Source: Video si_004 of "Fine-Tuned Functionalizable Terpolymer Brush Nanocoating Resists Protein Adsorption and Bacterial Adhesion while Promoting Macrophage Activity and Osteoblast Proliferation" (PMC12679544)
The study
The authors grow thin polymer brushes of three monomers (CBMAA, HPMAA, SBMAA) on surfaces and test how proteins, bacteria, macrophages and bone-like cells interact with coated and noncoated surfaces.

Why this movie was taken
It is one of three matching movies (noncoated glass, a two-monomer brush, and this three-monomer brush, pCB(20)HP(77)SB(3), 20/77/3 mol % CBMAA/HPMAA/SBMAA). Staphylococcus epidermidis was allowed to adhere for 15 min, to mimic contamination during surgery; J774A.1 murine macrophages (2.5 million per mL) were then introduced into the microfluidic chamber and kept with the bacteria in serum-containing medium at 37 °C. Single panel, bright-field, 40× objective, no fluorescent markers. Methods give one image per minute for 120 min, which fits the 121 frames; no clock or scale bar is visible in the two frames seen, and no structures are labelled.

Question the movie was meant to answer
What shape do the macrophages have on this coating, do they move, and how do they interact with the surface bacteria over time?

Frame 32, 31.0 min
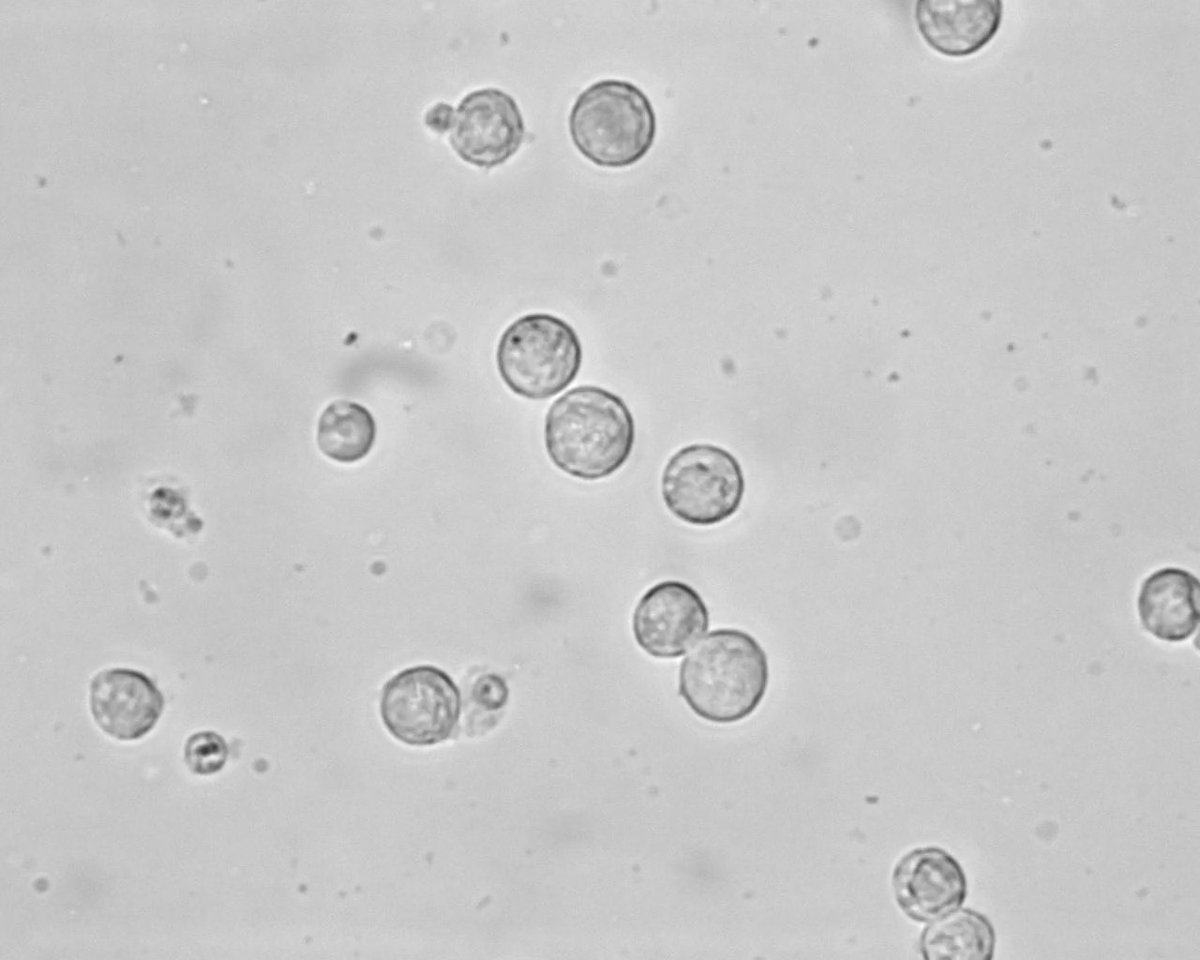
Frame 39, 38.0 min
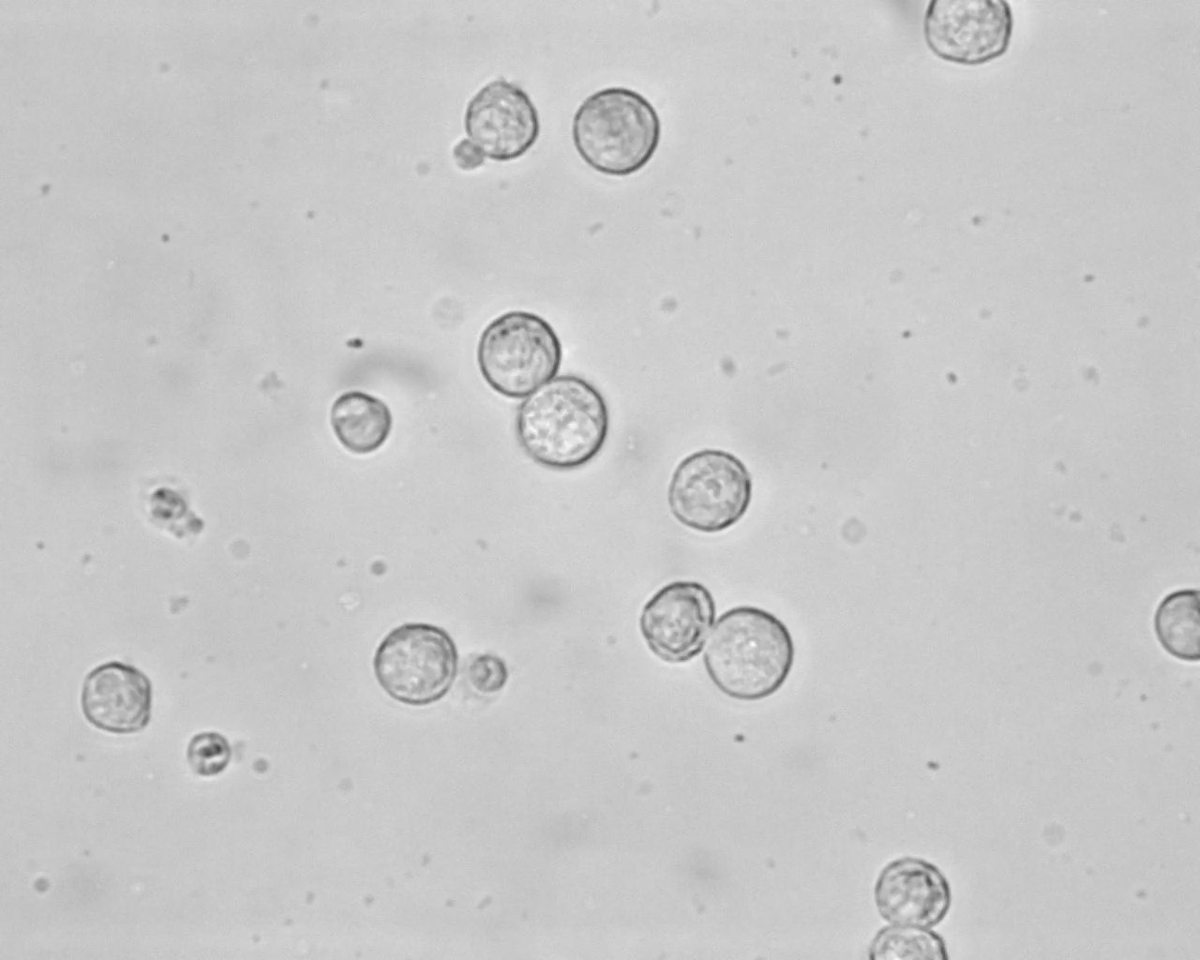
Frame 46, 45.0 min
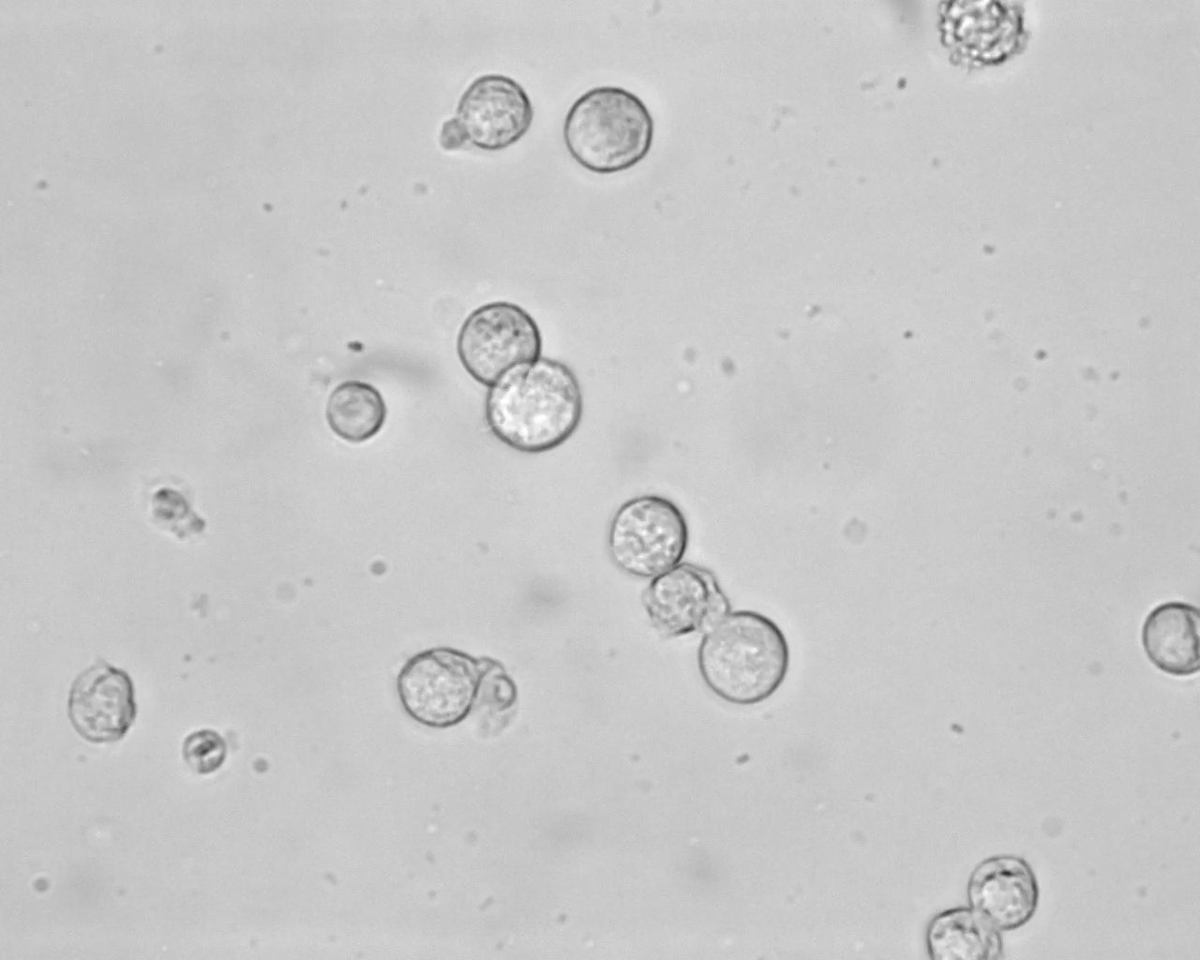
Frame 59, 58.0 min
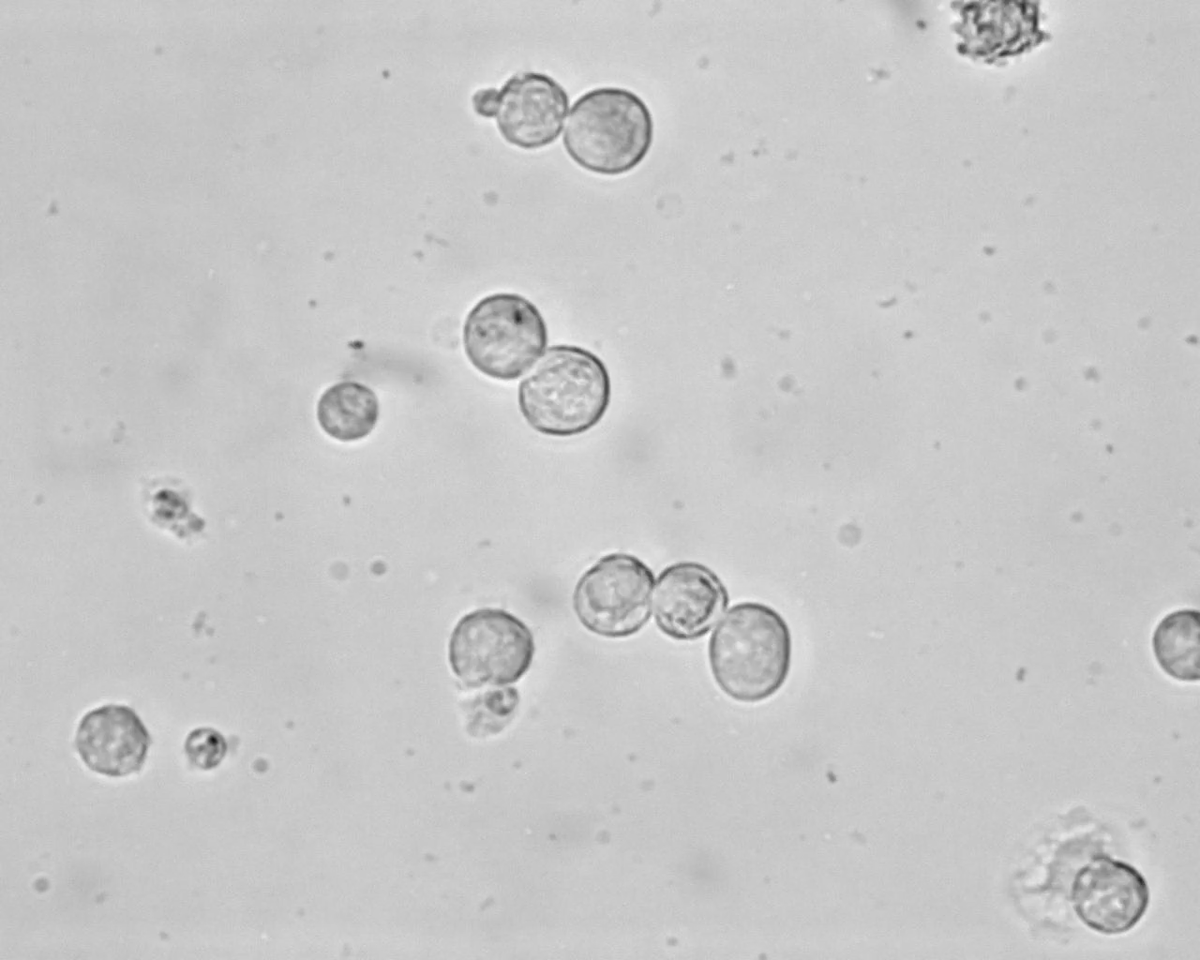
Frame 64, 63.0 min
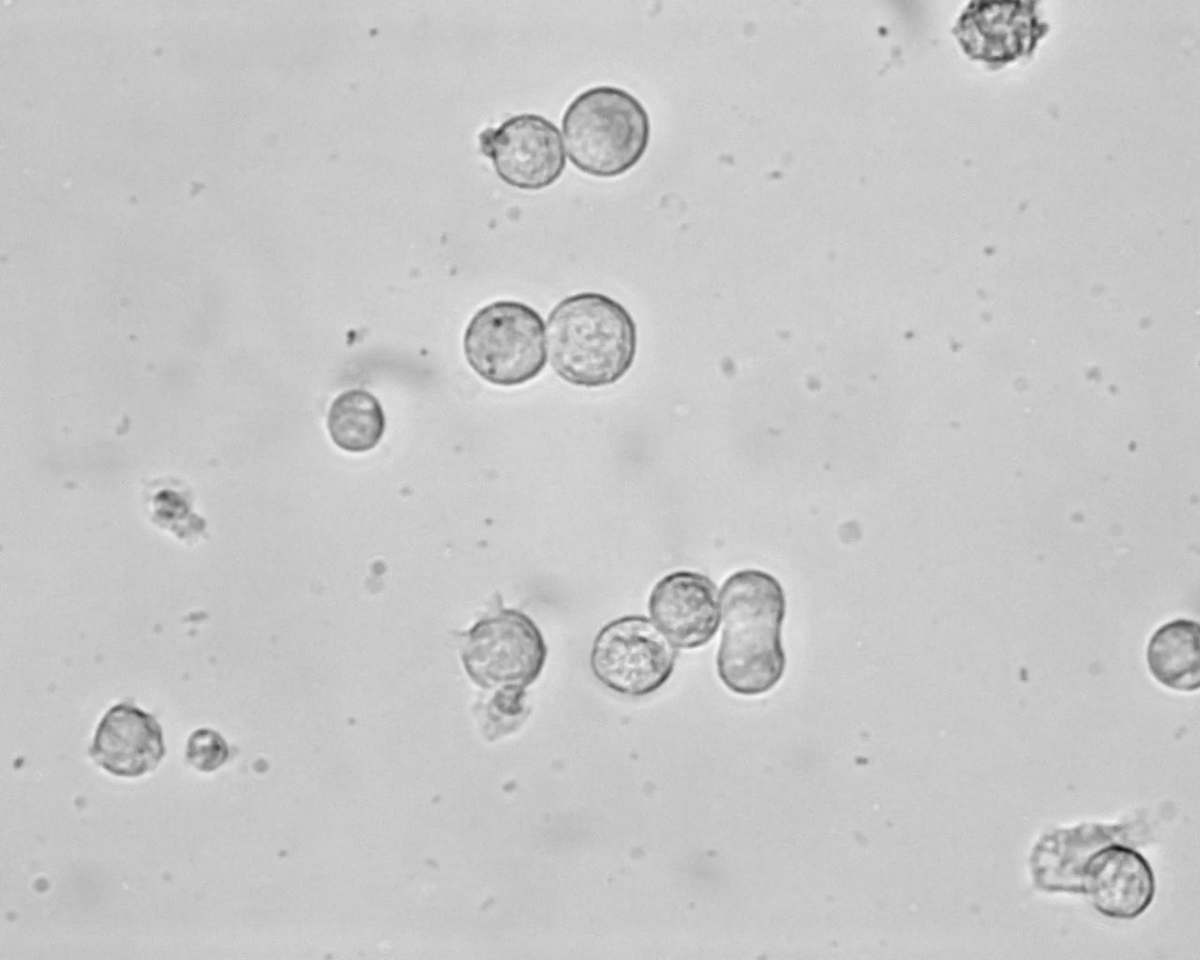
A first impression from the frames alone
A transient spur seems to reel in the remnant and convert a loose tether into lasting contact. A gap separates the cell and remnant through 41 min. A pale spur arches over the remnant at 43-45 min and is gone by 46 min. From 48 min the remnant is pressed against the cell and stays there to 120 min. By eye, the centre-to-centre distance is roughly steady from about 19 to 41 min, then drops by about a quarter across the spur event and stays short. The notes read the spur as a failed efferocytic cup. The lasting change suggests a successful reach-and-pull that stops before engulfment (inference).

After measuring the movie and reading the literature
Macrophage reaches over debris, then holds it closer
In one event, an immune cell on a slippery coating briefly put a thin arm over dead-cell debris that already touched it loosely, and over about ten minutes the debris core moved 4-5 micrometres closer and stayed there unswallowed, but whether the arm did the pulling is unproven.

What cannot be tested comes first: nothing in this unlabelled, single-plane movie shows that the spur pulled. The sequence was seen once, and the timing evidence is mixed.

On the brush coating, macrophages stay round. One lies beside the remains of a dead cell: a compact dark core with a pale ghost of membrane. The first reader proposed that a brief spur reeled this remnant in.

The spur exists. It is faint at 43 min, a curved arm at 44 and a sharp loop joined to the macrophage outline at 45, and gone at 46. Its signal, 13, 36 and 48 grey levels, stands well above the preceding baseline. The core's distance from the cell centre is flat near 75-76 px for 23 min, falls to about 59 px by 48-52 min and 53-56 px later, and never recovers. The clear gap shrinks from 5.7 um to 3.6, then 1.8, then contact. Stage drift does not explain it.

Several measurements go against the causal story. The gap was not empty: the ghost bridged it from about 11-16 min, and the two bodies already moved together. The first step arrives one frame before any spur signal. A comparable fall at about 12-17 min had no spur, and later darkening in the same sector brought no further lasting approach. The remnant also turned by about 80 degrees as the gap closed.

I lean, at about 45%, to a macrophage protrusion that helped draw in and turn the remnant but stopped short of engulfing it. At about 40%, the remnant simply turned on its sticky ghost with the spur a bystander. The spur being the remnant's own membrane is less likely, because the ghost lobe in the same place earlier was far fainter.

Neither of the two other movies repeats the sequence. On glass, a spreading sheet reaches a stuck remnant and the cell then sits against it. On the two-monomer brush, a remnant is partly wrapped and remains outside. A second pair in the main movie joins lastingly without an evident spur.

The source paper discusses pseudopodia and bacteria; I found nothing there on macrophages handling dead cells. Bead capture, draw-in, transient wrapping and retention without uptake are published, as are aborted cups and retracting ruffles. What is left is one example in a new setting.

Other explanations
1. Spur-independent turning (about 40%): the sticky ghost swung aside and let the core touch; the spur is a bystander ruffle. For: about 80 degrees of turning during closing, first step before the spur, spur-free fall at frames 13-18, second pair closing without an evident spur. Against: the lasting close contact is established across the spur event. 
2. The spur is the remnant's own ghost membrane (about 10%). For: a pale lobe lies above the core in frames 12-23. Against: that lobe gives at most 5 grey levels, the spur 36-48, and it joins the cell outline in frame 46. 
3. Focus, drift or out-of-plane roll (about 5%). For: core pattern changes between frames 43 and 44, and late images overlap. Against: the change lasts over 70 min and fixed debris is steady.

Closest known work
Nearest: PMC6032007 (opened). RBL-2H3 cells with fish receptor IpLITR 1.1b: an extension touches a bead and draws it to the surface in about 10 s, a pseudopod then crawls over it and withdraws, and the bead stays tethered; another is stated not engulfed. Same: reach, draw-in, transient arch, retention without uptake. Differs: opsonised beads, transfected mast-cell line, seconds, actin label. Left as new: only the setting, one J774A.1 cell and a dead-cell remnant on a polymer brush, with a ghost tether beforehand. 
PMC9674339 (opened): about 40% of zebrafish microglial cups round dying neurons abort; in vivo. 
PMC7948798 (opened): mouse macrophage ruffles roll over red cells; one particle was not ingested when the protrusion retracted. 
PMC3791455 (opened): J774A.1 filopodia hold surface-bound E. coli up to 40 min without inward pull; cites filopodia pulling targets as tentacles.

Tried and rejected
A single step timed to the spur: rejected, two steps plus a creep, the first before the spur. An empty gap beforehand: rejected. A spur-free null in the same pair: failed, since a comparable fall occurs at frames 13-18. Texture test for gap filling: inconclusive (10.6 against 10.2 on the opposite side before frame 42), so I relied on the kymograph and crops. Edge finder jumped to the core rim after frame 55, so late negative gaps only mean contact or overlap. Stage drift: rejected.

